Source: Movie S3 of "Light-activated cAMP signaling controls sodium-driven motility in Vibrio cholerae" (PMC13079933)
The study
The authors film swimming cells of Vibrio cholerae O1 strain AJ10, a river-estuary isolate from Okinawa, Japan, under dim and bright light of different colours, track single cells, and test whether and how illumination affects their swimming.

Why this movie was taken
It belongs to a set comparing spectral ranges (white, blue, green, red) selected with band-pass filters; this one is green, 520–570 nm. The caption says only V. cholerae; the strain is presumably wild-type AJ10. Single panel, 640 × 480 pixels. The paper describes dark-field recording, in which cells appear as small bright bodies on a darker background. No fluorescent marker is described; the green colour is presumably the filtered light. Printed labels give the wavelength band and "Light off" or "Light on"; "off" probably means very dim light, since cells are still imaged. Image brightness and noise therefore change with the light setting. The paper's motility videos were recorded at 60 fps for 10–20 s; this file's exact timing is not stated. The frames seen show no clock or scale bar.

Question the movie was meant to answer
Does cell swimming differ between light off and light on when the light is green?

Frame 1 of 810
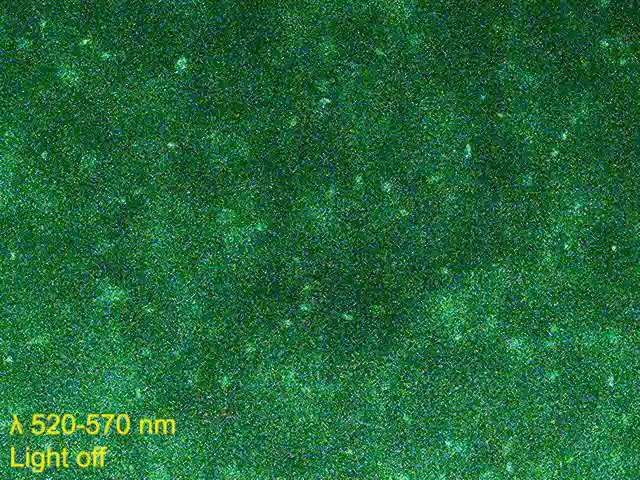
Each Vibrio cholerae cell is a curved rod a few micrometres long, driven by a single sheathed flagellum at one pole. From other work, sodium ions flowing in through PomA/PomB stators turn the flagellar motor. Counterclockwise rotation pushes the cell forward and clockwise rotation pulls it backward, and a flick of the flagellum on resuming forward swimming reorients the cell. Chemoreceptors bias these switches through the kinase CheA and phosphorylated CheY, so a light input could act on switching, on motor speed through the sodium gradient, or on both.

The experiment asks whether 520–570 nm light reaches that machinery. Flavin photoreceptors absorb blue strongly but little in this band, whereas a rhodopsin-like pigment could absorb it well; a change in swimming would therefore narrow the candidates, though it would not identify one.

The population is now in its dim-light baseline. Cells scatter light as sparse specks throughout the field, some compact and others diffuse, probably because they lie at different depths in the fluid. They show no obvious clustering, but the weak light leaves many cells near the noise, so their number and shape are uncertain. A single frame cannot show whether they are swimming, turning or drifting.

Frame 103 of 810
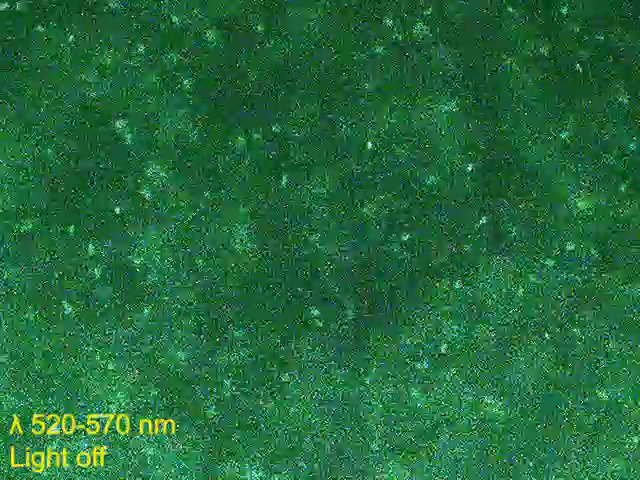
The population is swimming actively in dim light, with each cell probably spending its sodium gradient on flagellar rotation. Bright specks do not stay where they were; through the noise, many can be followed over about a quarter of a second on nearly straight paths, covering roughly ten body lengths per second if the file keeps 60 frames per second. The paths point in all directions and average to almost no net motion, which rules out bulk flow, and Brownian motion moves a micrometre-sized cell only about a micrometre in a second, so self-propulsion explains the reshuffling. In other work, *V. cholerae* averaged 94 µm/s in motility buffer (PMC8478464), fast enough to carry cells across the field and in and out of focus.

Cells remain scattered, without lasting clusters, so no sustained accumulation is evident. Paths are short because cells soon leave focus or fade into noise, so typical speed can be judged for the population better than reversals and flicks can for any one cell. The light is still off, making this the reference against which any green-light response must be judged.

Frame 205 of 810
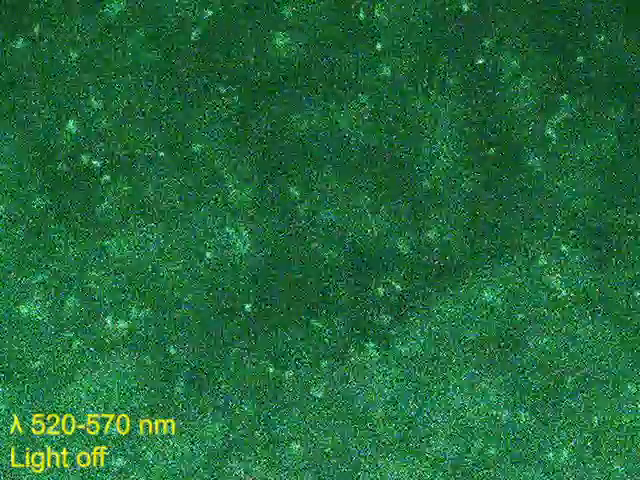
The population keeps up its dim-light swimming: typical speed stays near that of the previous interval, roughly ten body lengths per second at the presumed 60 frames per second, with no clear trend in the cells' spread or apparent abundance. Compact specks travel on separate, mostly straight paths without a shared direction, which still favours self-propulsion over flow. One diffuse patch left of centre stays put, perhaps an out-of-focus attached cell or debris, which argues against stage drift.

The sodium-driven motors are therefore probably still turning in most cells, with no sign of a collective stop that would suggest failing energy supply. At least one cell, toward the left edge, also appears to reverse: it moves one way for more than a body length, then returns along nearly the same line. That fits a switch in motor rotation, as expected if CheY-controlled reversals continue in dim light, though one event gives no rate. Brief pairs or groups of specks do not last, so they are more likely chance overlaps at different depths than cell-cell adhesion. With the light still off, this extends the reference period but says nothing yet about green sensitivity.

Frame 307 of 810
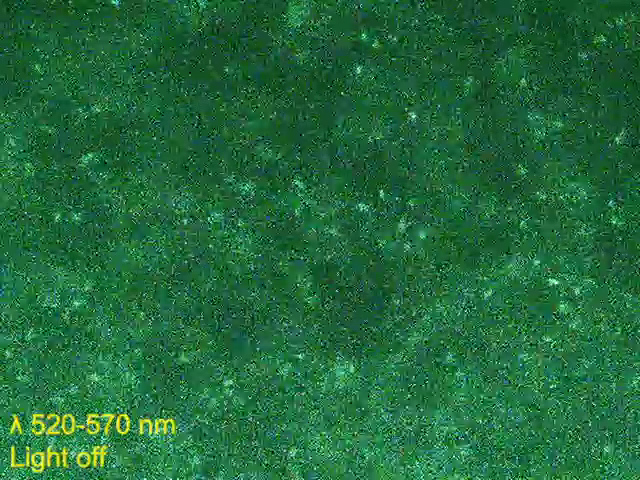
The cells are still swimming in dim light, because compact specks keep travelling on separate paths at an unchanged typical speed, without a shared direction or a clear fall in number. This suggests that sodium-powered rotation continues in much of the population. Two cells, one below and left of centre and one in the upper field, back up along nearly the line they came by, so reversals, probably CheY-controlled, form part of the dim-light baseline, although their rate cannot be read from so few.

The diffuse patch left of centre is hard to see in single noisy frames, but that site stays brighter than its surroundings throughout the interval. It is therefore probably a cell or small group held near one place slightly out of focus, and it still argues against stage drift. Other soft patches appear and vanish, consistent with cells moving through the depth of the fluid, though noise may contribute. With no sustained clustering or population-wide stop, the dim-light reference looks steady; green sensitivity remains untested.

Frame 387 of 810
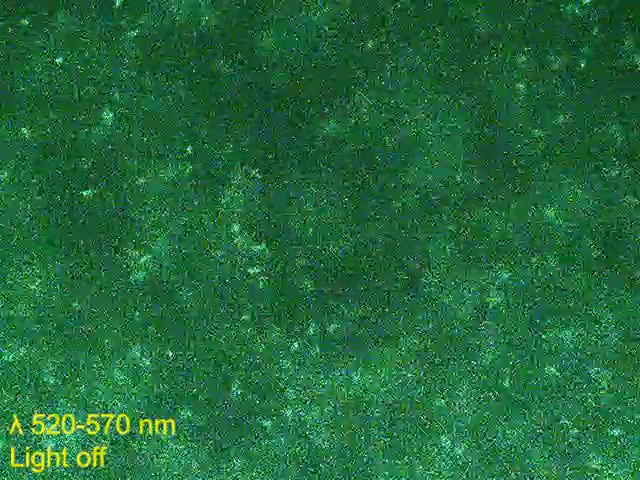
The cells show no clear population-level change and are still swimming in dim light. Compact specks move on separate courses, as expected if sodium-driven flagella carry individual cells. If the file keeps the paper's 60 frames per second, a cell typically travels about two body lengths in a fifth of a second. Diffusion would then move it by less than its own length, so propulsion is the better cause, though noise also cuts many paths short.

Compact cells look sparser right of centre now, but their apparent number there rises and falls throughout the interval, so I read this as cells changing depth or fading into noise rather than a loss of motility. The short groups left of centre do not persist long enough to suggest adhesion. A small share of cells, perhaps a tenth of the brightest, keeps its place, so some cells were already held before any bright light. Typical speed has not drifted since the start, which gives a usable population baseline, while reversal rate stays poorly known; with the light still off, the cells' sensitivity to green light is untested.

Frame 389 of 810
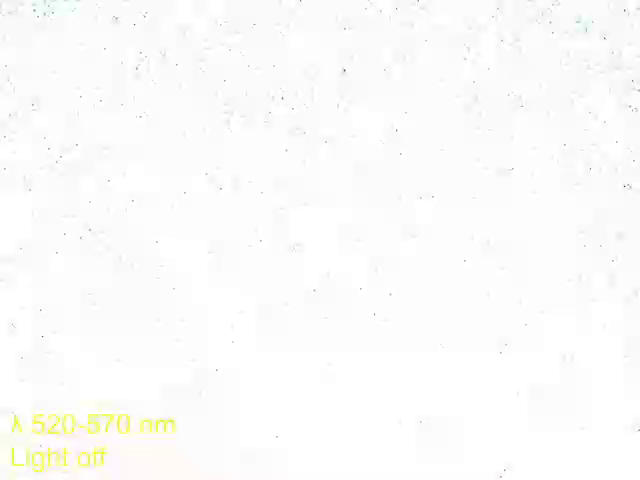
The cells have probably just received their first bright green light. Within two frames, the whole field jumps from near-noise to saturation, far too fast and too uniform for any change in the bacteria. The label still reads "Light off", so it probably lags the switch by a few frames, though a flash added in editing cannot be excluded. The camera, still set for dim light, is overwhelmed; the cells' absence therefore says nothing about their number or motility, and the scattered dark points should not be read as bacteria.

At 60 frames per second, only about 30 milliseconds would have passed. In *E. coli*, a chemoreceptor signal takes roughly a tenth of a second or more to reach the motor through phosphorylated CheY, so a switching response is unlikely to be complete even if these cells sense green. This moment probably marks stimulus onset; any response must be judged once single cells are visible again.

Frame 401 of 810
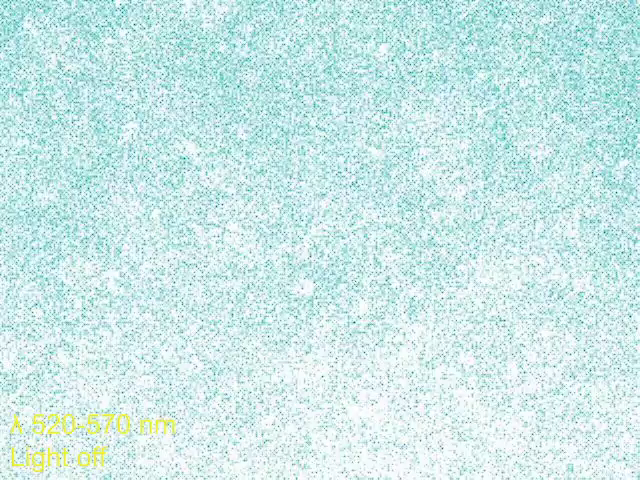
The cells have probably now spent about 0.2 s in bright green light, if the file keeps 60 frames per second. In *E. coli*, that is long enough for a chemoreceptor signal to reach the motor through phosphorylated CheY, so an early change in switching is possible here, but swimming cannot yet be read. The overexposure lifts in steps, most sharply near the end, probably as the camera lowers its gain or exposure. It therefore reports nothing about the bacteria.

A few compact bright bodies, likely cells, re-emerge across the field in the last two sampled moments, so at least some remain in view after onset. One near the centre keeps almost the same place, but over only some 30 ms this cannot separate a stopped cell from a slow one. The sustained brightness makes an edited-in flash less likely. The label still reads "Light off", so if this is the switch, its lag is longer than the few frames I suggested.

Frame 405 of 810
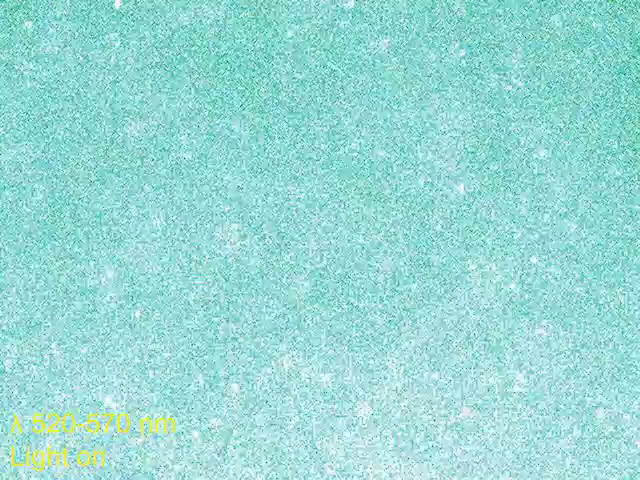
The cells are now in confirmed green light. The label turns to "Light on" about 15 frames after the brightness jump, so that jump was very likely the real switch and not an edited-in flash. If the file runs at 60 frames per second, any green-sensitive pathway has had about a quarter of a second to act.

As the overexposure clears, scattered compact cells reappear, so many were probably hidden, not lost. Their behaviour looks mixed. Near the label, one bright cell stays almost in place throughout, perhaps attached, slow or swimming along the viewing axis. Several others lose their counterparts, including the near-centre cell I noted before, which fits continued swimming or depth change.

The pattern then barely changes over the last two frames, right after that turnover. This could be a repeated frame or simply too short an interval, so I do not read it as a collective stop. Whether green light alters motor speed or CheY-controlled reversals remains open.

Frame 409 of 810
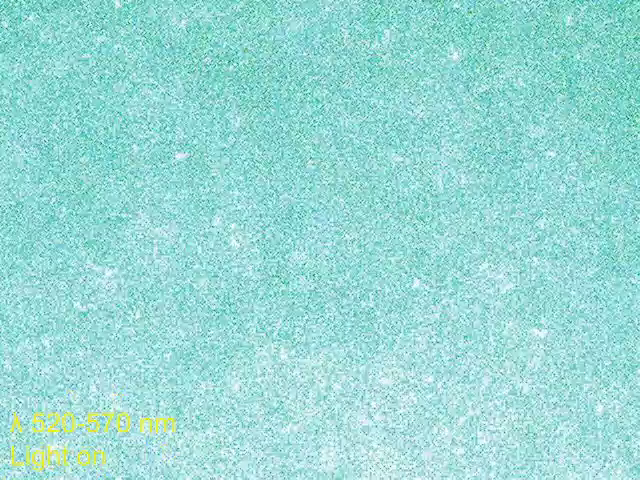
The cells show no collective stop or clear change in swimming during this very short stretch of green light, about 0.07 s if the file keeps 60 frames per second. Several compact cells, including ones above centre, left of it and near the right edge, seem to keep their places to within about their own size. Others, such as a bright one right of centre, lose any clear counterpart. That mixture fits cells moving at different speeds and depths. At typical speeds from other work, a swimmer would cover only a few micrometres in this time, so those that stay could still be swimming.

The bright cell near the label fades by the end, which weakens my suggestion that it was attached and makes a depth change more likely, though noise could hide it. The remaining haze still hides most cells, so a small change in speed could not be seen here. Any CheY-controlled change in reversals would need longer tracks to reveal it.

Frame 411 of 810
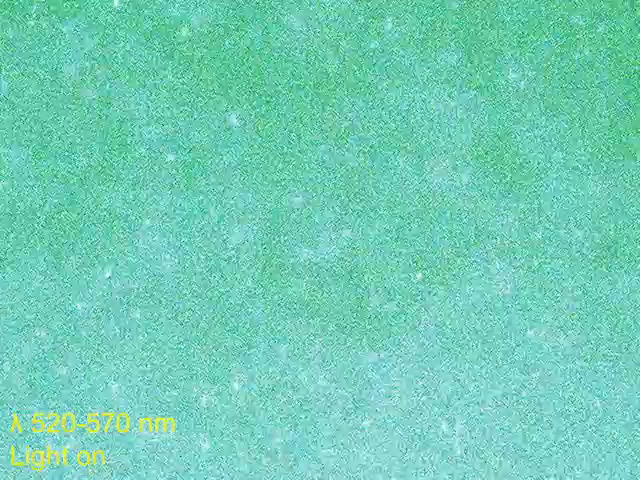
The cells show no collective response to green light over these two frames, and at least one is probably still swimming. A compact cell right of centre shifts by roughly its own apparent size, while a fainter one nearer the right edge and another at the top edge hardly move. That difference argues against stage drift or uniform flow. In about 33 ms, if the file keeps 60 frames per second, diffusion would move a cell by only a fraction of its length, so flagellar propulsion is the likelier cause, though noise blurs the cell's exact position.

The bright cell above and right of centre loses its counterpart, perhaps by leaving focus. Many faint specks in the lower part of the field also fade as the camera exposure keeps falling, so their loss does not mean fewer cells.

About 0.4 s after the switch, CheY signalling could already have altered reversals, but one small step reveals neither a reversal nor a speed change.

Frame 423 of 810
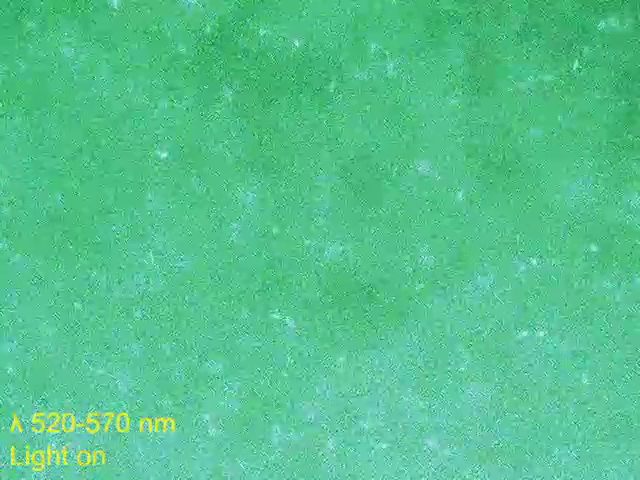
The cells are still swimming on independent courses, about 0.6 s after the switch at the presumed 60 frames per second. In the right half, once the lower exposure makes cells clearer, one compact cell moves rightward by roughly two cell-images and another creeps downward, while a third between them and the lower edge barely moves. These separate directions argue against flow or stage drift, and the steady displacements favour slow propulsion, or swimming partly along the viewing axis, over diffusion.

A pair of specks below and right of centre persists throughout, perhaps attached or slow cells. Most bright cells visible at the start, however, have lost their counterparts by the end. Over a comparable fifth of a second in dim light, turnover looked similar, so no collective stop or strong slowing is apparent.

No tracked cell clearly reverses, but these paths are too short, and image updates too uneven, to rule out a change in CheY-controlled switching.

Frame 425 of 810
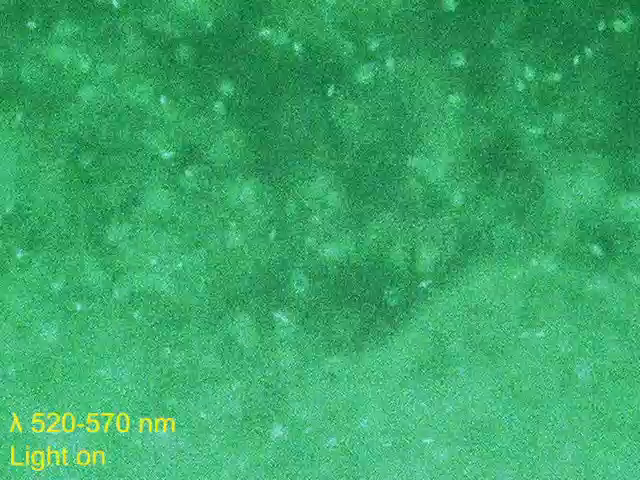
The population is denser and spread through more depth than the overexposed view suggested, and its swimming shows no clear change over these two frames. Many cells appear at once between neighbouring frames, as the background darkens, so the camera has uncovered cells already there rather than green light drawing them in. Some are compact and in focus, while others form soft discs or faint rings, as expected of cells above or below the focal plane.

Several cells visible before, including one left of centre in the upper field, stay within about their own size. Over about 33 ms at the presumed 60 frames per second, this fits slow, attached or still-swimming cells, and does not indicate a stopped motor.

My earlier match between dim-light and bright-light turnover now looks weak, because so many cells were hidden that fading into noise could pass for movement. CheY-controlled switching remains untested, but the clearer view should allow better tracking.

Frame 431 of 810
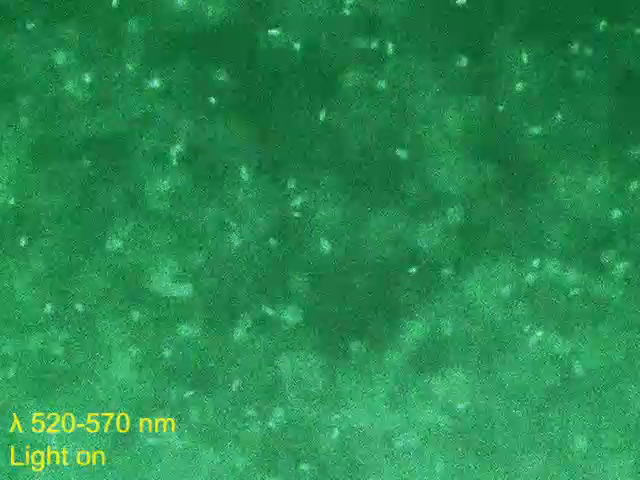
The cells are swimming in bright green light, each on its own course, and single paths can now be followed. One compact cell above centre travels steadily downward and slightly leftward by two to three cell-images. At the left edge another moves steadily upward, and one in the upper left moves up and to the left. These opposed, sustained steps rule out uniform flow or stage drift as their cause. Over about 0.1 s at the presumed 60 frames per second they exceed diffusion, so flagellar propulsion is the likely driver.

Two cells in the upper left converge until their images meet, perhaps crossing at different depths rather than adhering. A cell near the top hardly moves, so motility is mixed, as it was in dim light.

About 0.7 s after the switch, the motors of at least some cells keep working. The paths I can follow show no reversal or flick, but they are too short to estimate CheY-controlled switching, and too few for a fair comparison with the dim-light speed.

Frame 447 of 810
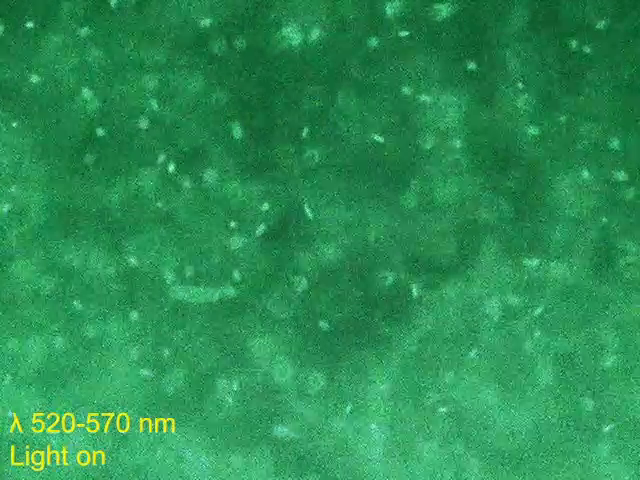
The cells keep swimming in green light, and some are now sharp enough to show the rod moving along its own long axis, as a single polar flagellum would drive it. One rod left of centre travels upward throughout, by two to three of its own lengths, while another above centre moves leftward and slightly up. If the file keeps 60 frames per second, the faster one covers roughly ten body lengths per second, so its motor is clearly still turning about a second after the switch.

Two cells near the centre overlap in a V and then separate, so they probably met in passing and did not adhere. A cell below them heads leftward, then appears to bend upward. This may be a reorientation, but crowding leaves its identity uncertain, and it cannot be called a flick.

A soft bar beside it lengthens to four or five cell lengths, too fast for growth; an out-of-focus filament or debris tilting into view is likelier. Near-identical final frames again look like repeats, not pauses.

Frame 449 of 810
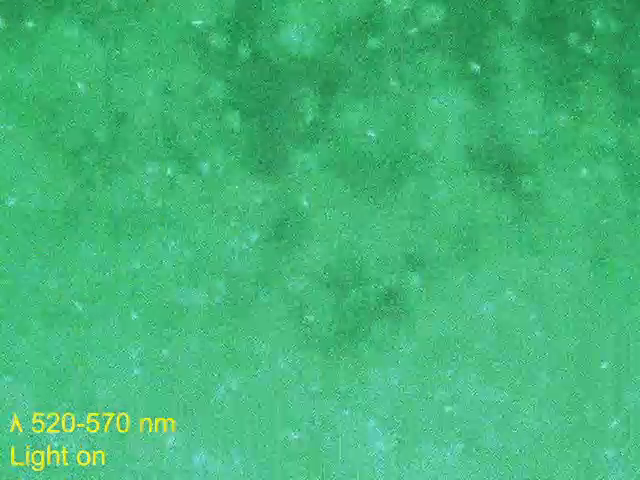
The cells that can still be followed keep swimming on their previous courses while the background brightens abruptly. The rod left of centre moves upward along its own axis by roughly half its length, and the one above centre continues leftward and slightly up. At the presumed 60 frames per second, those steps take about 33 ms and remain near ten body lengths per second, so neither motor has visibly stopped or reversed. Two cells in the lower left and one near the right edge barely move, so motility still looks mixed.

Most other cells are lost against the brighter background within one frame, too quickly for the population to have swum away or lysed. Either the lamp was turned up or the camera raised its exposure. If it was the lamp, the cells now receive a second light step, too recent for a full CheY-mediated response. The soft bar disappears in the same frame, so its loss cannot be read as movement, and my filament suggestion stays unconfirmed.

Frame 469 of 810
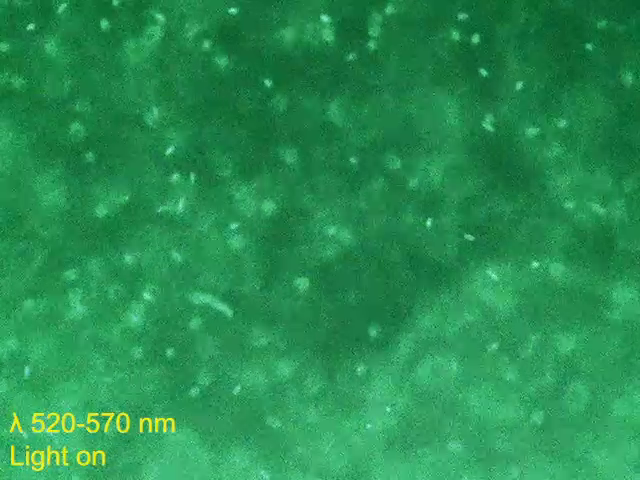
The cells swim on through the brightening with no visible reversal, about 1.3 s after the switch at the presumed 60 frames per second. The upward-moving cell left of centre and the leftward-moving one above it both hold their courses for about four body lengths, still near ten lengths per second. Both blur into soft discs, so they are probably swimming out of the focal plane with their motors still running. Right of centre, one rod heads downward while another moves leftward, faster, so flow cannot explain the paths.

For these two cells, 0.3 s without a switch fits steady forward runs, but it is too short to show whether green light suppresses CheY-controlled reversals.

Hidden cells reappear as the background darkens again, which favours camera exposure over a second light step. The soft bar also persists and sharpens into a curved body about four cell lengths long, drifting slowly; this strengthens the filament idea, though a chain or debris remains possible.

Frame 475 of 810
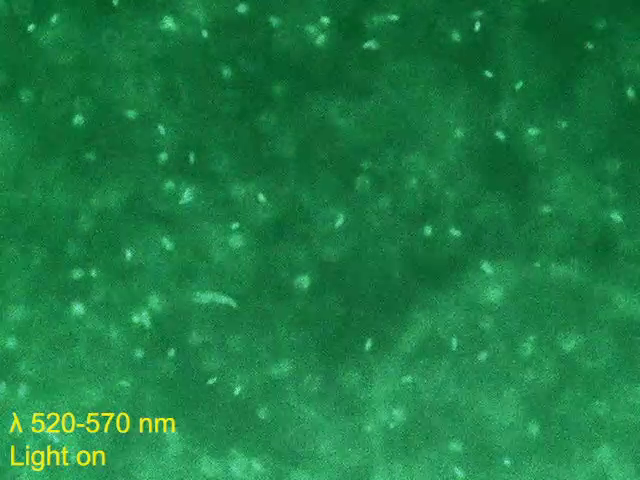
The cells keep swimming on separate, nearly straight paths about 1.4 s into green light at the presumed 60 frames per second. Right of centre, the downward rod and the faster leftward one hold their courses and draw closer, with the leftward cell still covering roughly ten or more body lengths per second. Left of the upper centre, an elongated blur resolves into two cells moving apart, one leftward and one down along its own axis. Their opposed motion requires self-propulsion, and their sharpening suggests they enter focus as the background darkens.

Two cells in the upper right barely move, so motility remains mixed. None of the paths I can follow shows a clear reversal or flick, but 0.1 s is too short to judge CheY-controlled switching.

The long curved body pivots by about ten degrees, with one end moving more than the other. That could be a slowly turning filament, but passive rotation of a chain or debris fits equally well.

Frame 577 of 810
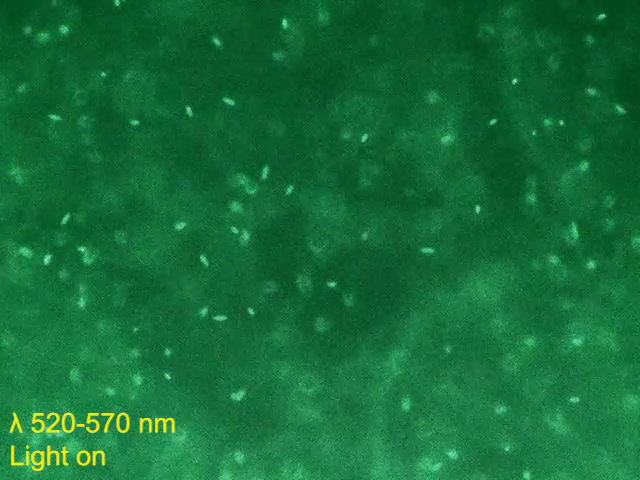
Most cells are still swimming after about 3 s of green light, at the presumed 60 frames per second. Sharp rods travel on nearly straight paths in every region without sustained clustering or collective halt, so green light causes no obvious general motor failure. They step about a fifth farther per frame than in dim light. A faster motor could do that, but the frames also carry about a fifth more distinct camera images per unit of playback in the light, so the gain may be timing and not biology.

Reversals continue: a cell in the upper right moves up and right by more than a body length, then backs along the same line. CheY-controlled switching, the likely cause, is therefore probably not abolished by light.

Several cells, including one left of centre and one in the upper right, stay almost in place for the whole 1.7 s. They are probably attached or non-motile, and their fixed positions argue against stage drift and uniform flow.

The long curved body appears to travel left, roughly along its axis, by nearly one of its lengths in 0.3 s, then continues as a fading blur. That revises my "drifting slowly": a swimming filament leaving focus now seems likelier than debris.

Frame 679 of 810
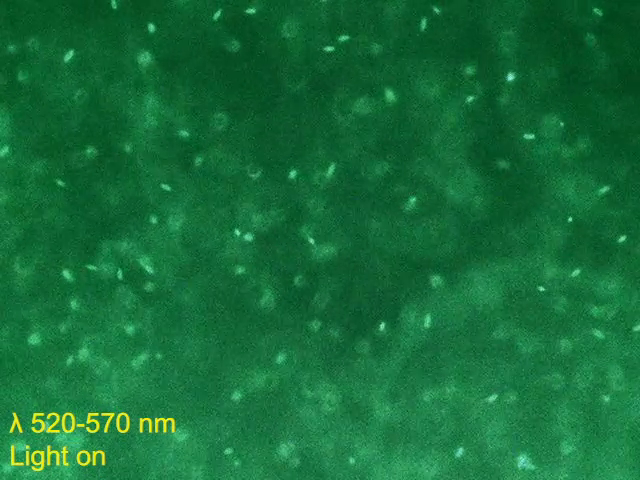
Most cells keep swimming after nearly 5 s of green light, at the presumed 60 frames per second. Individual rods can be followed for a few tenths of a second on mostly straight courses, and their typical speed is close to that in the previous interval, with no lasting loss of cells. Their sodium-driven motors therefore show no delayed collective failure or slow build-up of speed. Some cells also reverse: one below and left of centre swims up and left, then backs down and right with the same orientation, and one in the upper field, right of centre, does the same vertically. Motor switching, probably set by CheY, thus goes on in the light.

A minority stays put throughout. The fixed cells left of centre and in the upper right have not moved far, and a rod near the top right corner and a close neighbour of the left-of-centre cell also hold position. That neighbour changes orientation while its position barely shifts, so it is probably attached near one end and pivoting, though passive wobble could suffice. The left-of-centre site was already occupied in dim light, and about the same share of cells was held then, so green light need not have caused these arrests.

Four or five rods gather briefly in the upper right and then scatter, more like chance crossings than adhesion or accumulation.

